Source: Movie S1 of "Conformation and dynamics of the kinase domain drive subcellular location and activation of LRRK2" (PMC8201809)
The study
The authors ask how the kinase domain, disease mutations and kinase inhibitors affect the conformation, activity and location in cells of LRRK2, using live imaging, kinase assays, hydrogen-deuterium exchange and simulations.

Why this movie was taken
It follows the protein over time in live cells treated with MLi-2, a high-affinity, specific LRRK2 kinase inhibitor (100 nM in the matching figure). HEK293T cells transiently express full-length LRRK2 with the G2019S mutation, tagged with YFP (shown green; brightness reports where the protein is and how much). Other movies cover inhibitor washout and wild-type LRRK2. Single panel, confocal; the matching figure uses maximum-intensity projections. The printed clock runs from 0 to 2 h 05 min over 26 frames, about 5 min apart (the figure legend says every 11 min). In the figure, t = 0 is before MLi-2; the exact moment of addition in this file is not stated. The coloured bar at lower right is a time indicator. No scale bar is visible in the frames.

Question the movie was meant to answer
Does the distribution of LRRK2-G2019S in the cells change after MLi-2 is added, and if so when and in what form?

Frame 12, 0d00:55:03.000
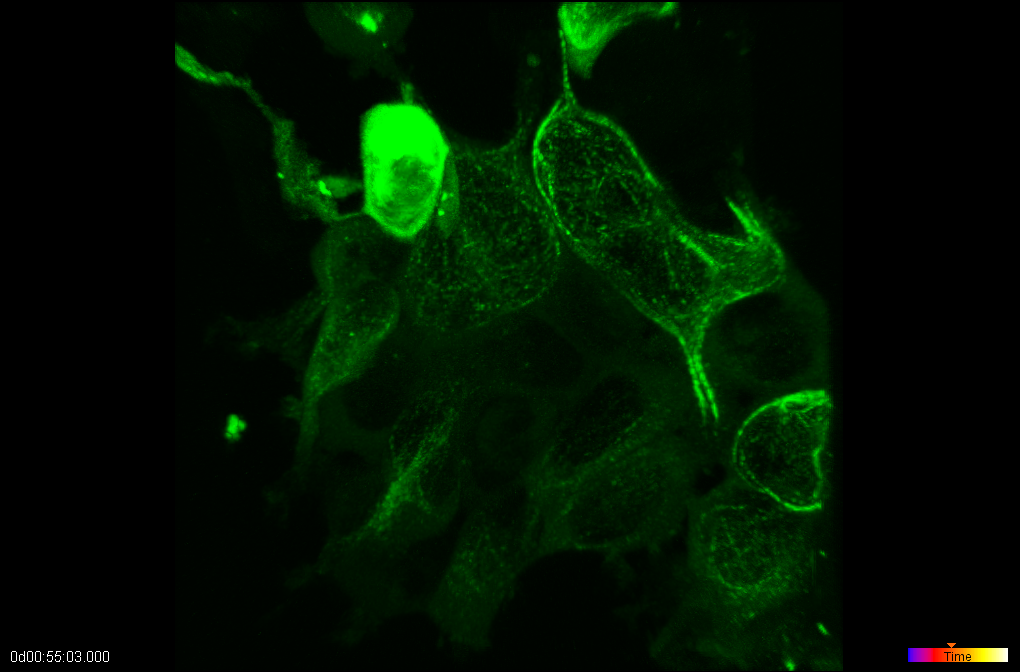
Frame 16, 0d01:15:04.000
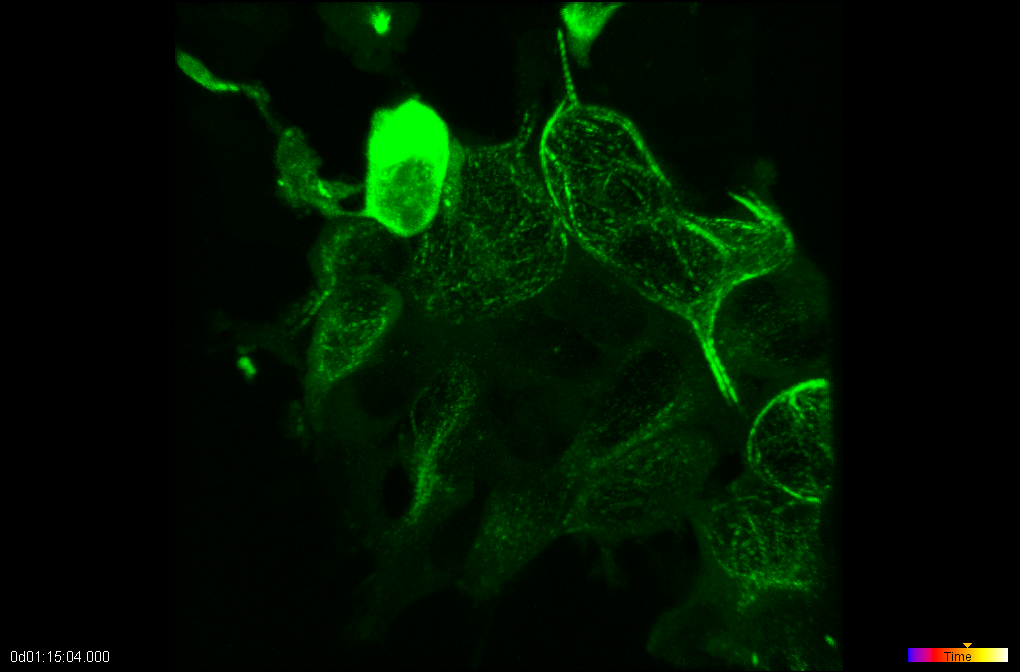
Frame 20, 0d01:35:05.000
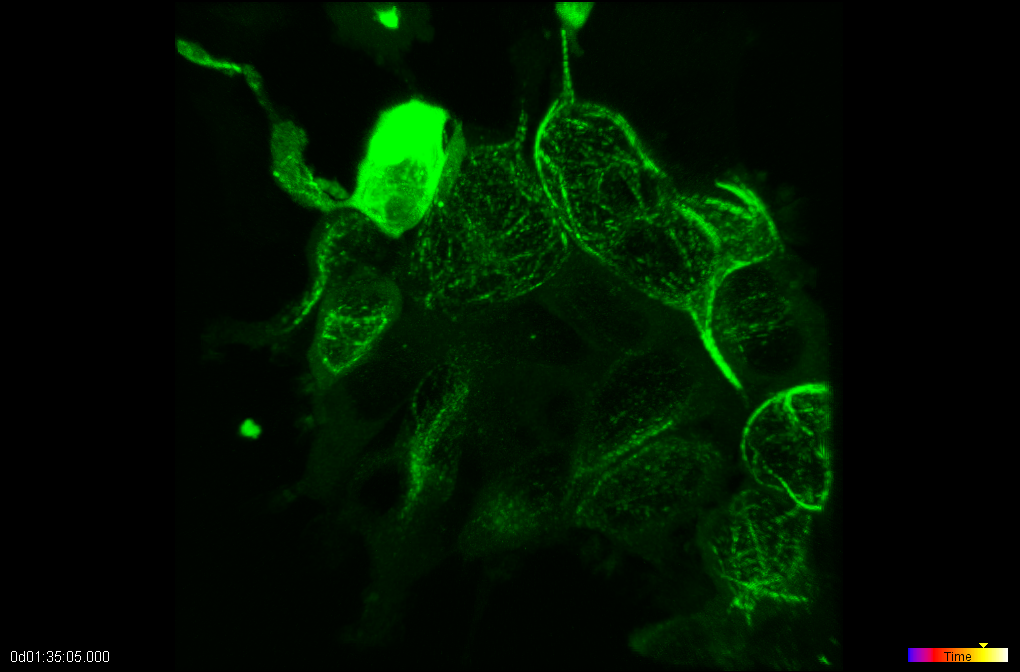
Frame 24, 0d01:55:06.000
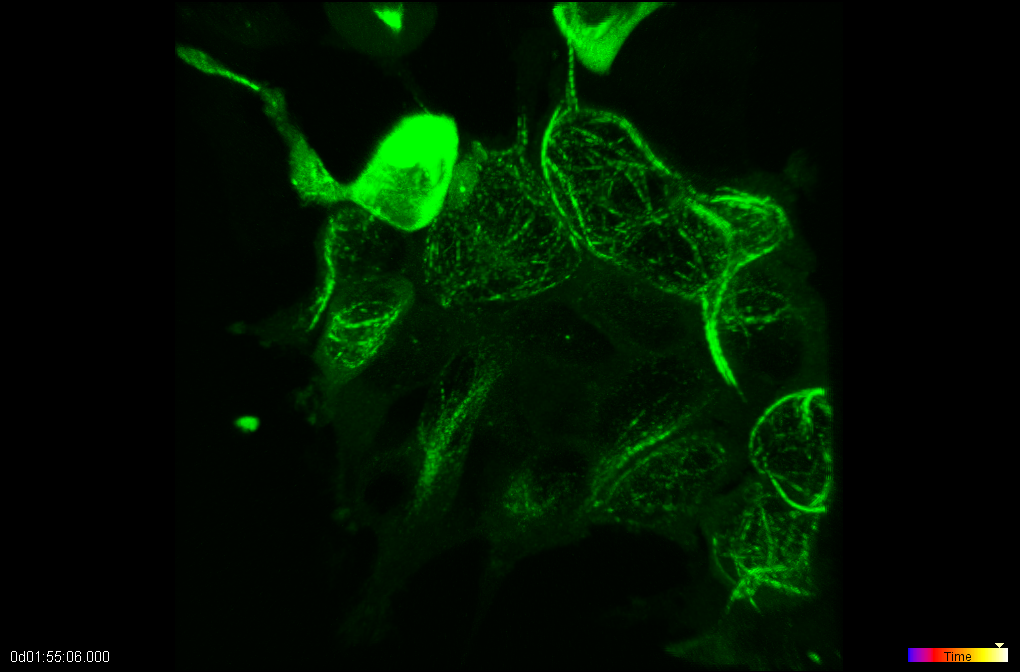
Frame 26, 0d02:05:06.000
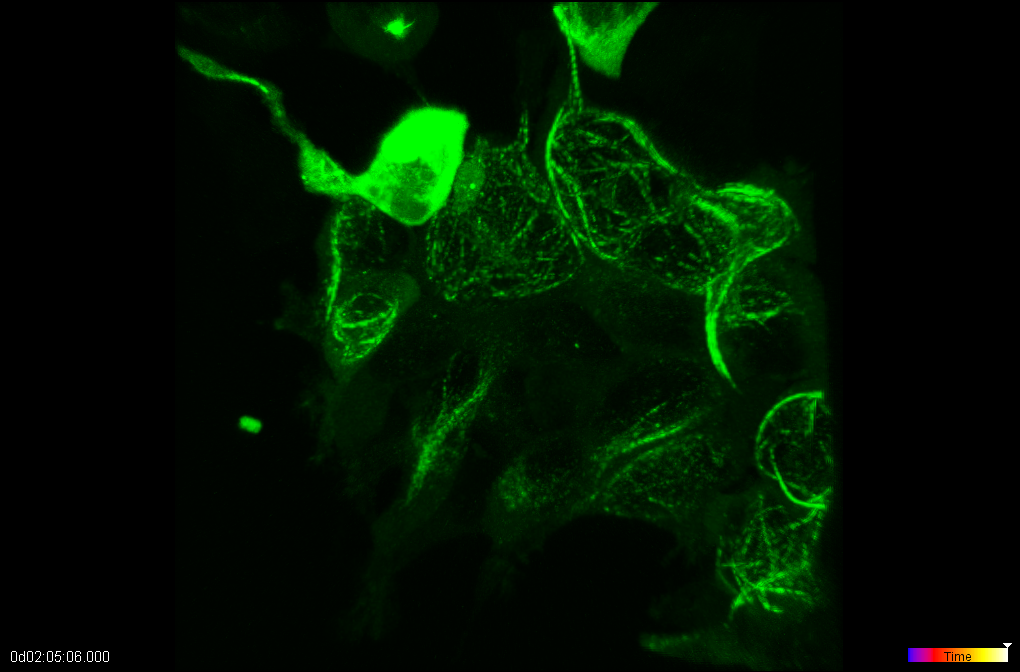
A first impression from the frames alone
A solitary LRRK2 dot persists in almost dark cytoplasm without visible filaments. From about frame 10 one small dot is seen in the close-ups in a region with almost no other signal. It stays in nearly the same place relative to its neighbours to frame 26, and no filaments are seen around it. Dots that preceded filaments were noted in two other cells, but here the dot seems to be the only response. Inference: one site, perhaps the centrosome or a primary-cilium base, may bind inhibited LRRK2 at concentrations too low for filament assembly. That would make it a high-affinity target hidden by filaments in brighter cells. LRRK2 and its Rab substrates are linked to centrosomal and ciliary defects in other work, so the place would matter.

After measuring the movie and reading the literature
One growing LRRK2 dot in two dim cells
About half an hour after a LRRK2 inhibitor is added, two of eight very dim cells examined each develop one dominant LRRK2 dot beside or over the nucleus that brightens for 90 minutes without visible filaments; what the dot sits on, and whether the inhibitor causes it, was not tested.

What is missing comes first. No marker, z view, untreated time-lapse or expression series is available, so neither the site of the dot nor its dependence on the drug is tested.

LRRK2 is mostly diffuse in the cytosol; when MLi-2 locks its kinase domain, overexpressed LRRK2 collects on microtubules. The question is whether a nearly dark cell shows a single favoured site instead.

The dot is real. It becomes visible at frame 8-9, about 30 min after the drug, which was added right after frame 2. I tracked it to frame 26. Its flux rises from 331 to about 2,000 while nearby background stays flat or falls slightly. Synthetic dots show that an object of its late brightness would have been found in early frames; a faint one would not. A one-frame spot before drug leaves some doubt. The dot travels broadly with its cell, near and then over the nucleus, though its offset to the nucleus changes by 23 px. No filaments are seen there, only faint late specks.

A second very dim cell gains one dot over the same period. That makes two of five dim cells examined here, and none of three in the wild-type movie: two of eight. In the wild-type movie, two brighter cells picked by eye gain a central dot or cluster at frames 7-9, before specks spread, but their tracks are unsteady.

Three results weaken a drug-made centrosomal site. Most dim cells show nothing new. One dim wild-type cell has a solitary dot before any drug. The upper wild-type cell also had dots at frames 1-2. LRRK2 can thus form single foci without inhibitor, and in projection a position over the nucleus is common by chance. An inclusion or vesicle-associated focus is as likely as the centrosome. High affinity is not shown: dense microtubules alone could give the brightest spot.

The paper reports early 'satellites' throughout the cell, then filaments, not this single site; Fig. 2 shows other cells. The nearest independent result is a 2026 proximity study in which MLi-2, but not a type II inhibitor, moved LRRK2 towards centriolar satellite proteins. Another found LRRK2-gamma-tubulin proximity unaffected by MLi-2 and warned about bulky N-terminal tags. What remains new is the live time course of one growing dot in two cells.

Verdict: observation confirmed and extended; interpretation open. The decisive test is low-level LRRK2 with PCM1, gamma-tubulin and lysosome markers, with untreated, type II-inhibitor and microtubule-depolymerised controls.

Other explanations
1. Single inclusion, condensate or lysosome-associated focus (about 40%, as likely as the best reading). For: compact dots before drug in other cells of sm01 and sm03, including a dim sm03 cell; PMC3631100 describes inhibitor-induced cytoplasmic accumulations at low expression. Against: new onset and steady growth after the drug in the two dim cells; only one dominant dot. May also be drug-independent. 
2. Randomly placed microtubule-bound cluster with too little protein to extend (about 15%). For: the paper's 'satellite' stage; late faint specks; most dim cells have none. Against: juxtanuclear in both dim cells, weakly. 
3. Debris, neighbour's process or non-cell object (about 4%). For: projected volumes. Against: steady brightening, movement with cell, second cell. 
4. Noise, display or focus artefact (about 1%). Against: z 42-49 over many frames; dark background (6-7) and mean intensity (29-34) change little. 
Centrosome versus primary-cilium base cannot be separated.

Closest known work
PMC13304329 (opened, passages), the nearest: MLi-2 but not GZD-824 redirects LRRK2 proximity to centriolar satellite proteins in HEK293; PCM1 knockdown removes LRRK2-SSX2IP proximity. Same drug, cell family and suggested place. Left as new: the live time course of one growing dot, in 2 cells; the site link is untested. 
PMC8201809 (source, opened): many satellites then filaments; no single site described. 
PMC3631100 (opened, passages): H-1152 gives fibrillar, tubulin-colocalised LRRK2 pools in low-expressing lines; fixed cells, other inhibitor. 
PMC12238589 (opened, passages): LRRK2-gamma-tubulin proximity, likely centrosomal, MLi-2-independent; tag caution; no relocation of endogenous LRRK2 in macrophages with MLi-2. 
PMC13405622 (opened, passages): MLi-2-treated LRRK2-I2020T as filaments, puncta and diffuse. 
PMC6243087 (opened, passages): kinase-dependent centrosomal phospho-RAB8A, a different effect. 
PMC9346292, PMC9198432, PMC5778812: abstract openings only; kinase-dependent centrosome defects.

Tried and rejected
Noise/artefact: rejected by tracking and synthetic-dot injection. Present unchanged before drug, for dot 1: rejected at late brightness; a faint (flux about 200) or mobile precursor is not rejected (frame-2 spot). Injection was not run for dot 2 or sm03. Fixed debris: unlikely, it moves with the cell. Unique dot: rejected, a second dim cell has one. General feature of dim cells: rejected, 6 of 8 lack a new one. Drug-specific solitary dots as a class: rejected, one dim sm03 cell has one before drug. Centriole doublet: not resolved; slight elongation at f26 is not enough. Washouts cannot test onset. Tracks that jumped (f20; 'dot2') were corrected or discarded; the wild-type tracks are partly unreliable.

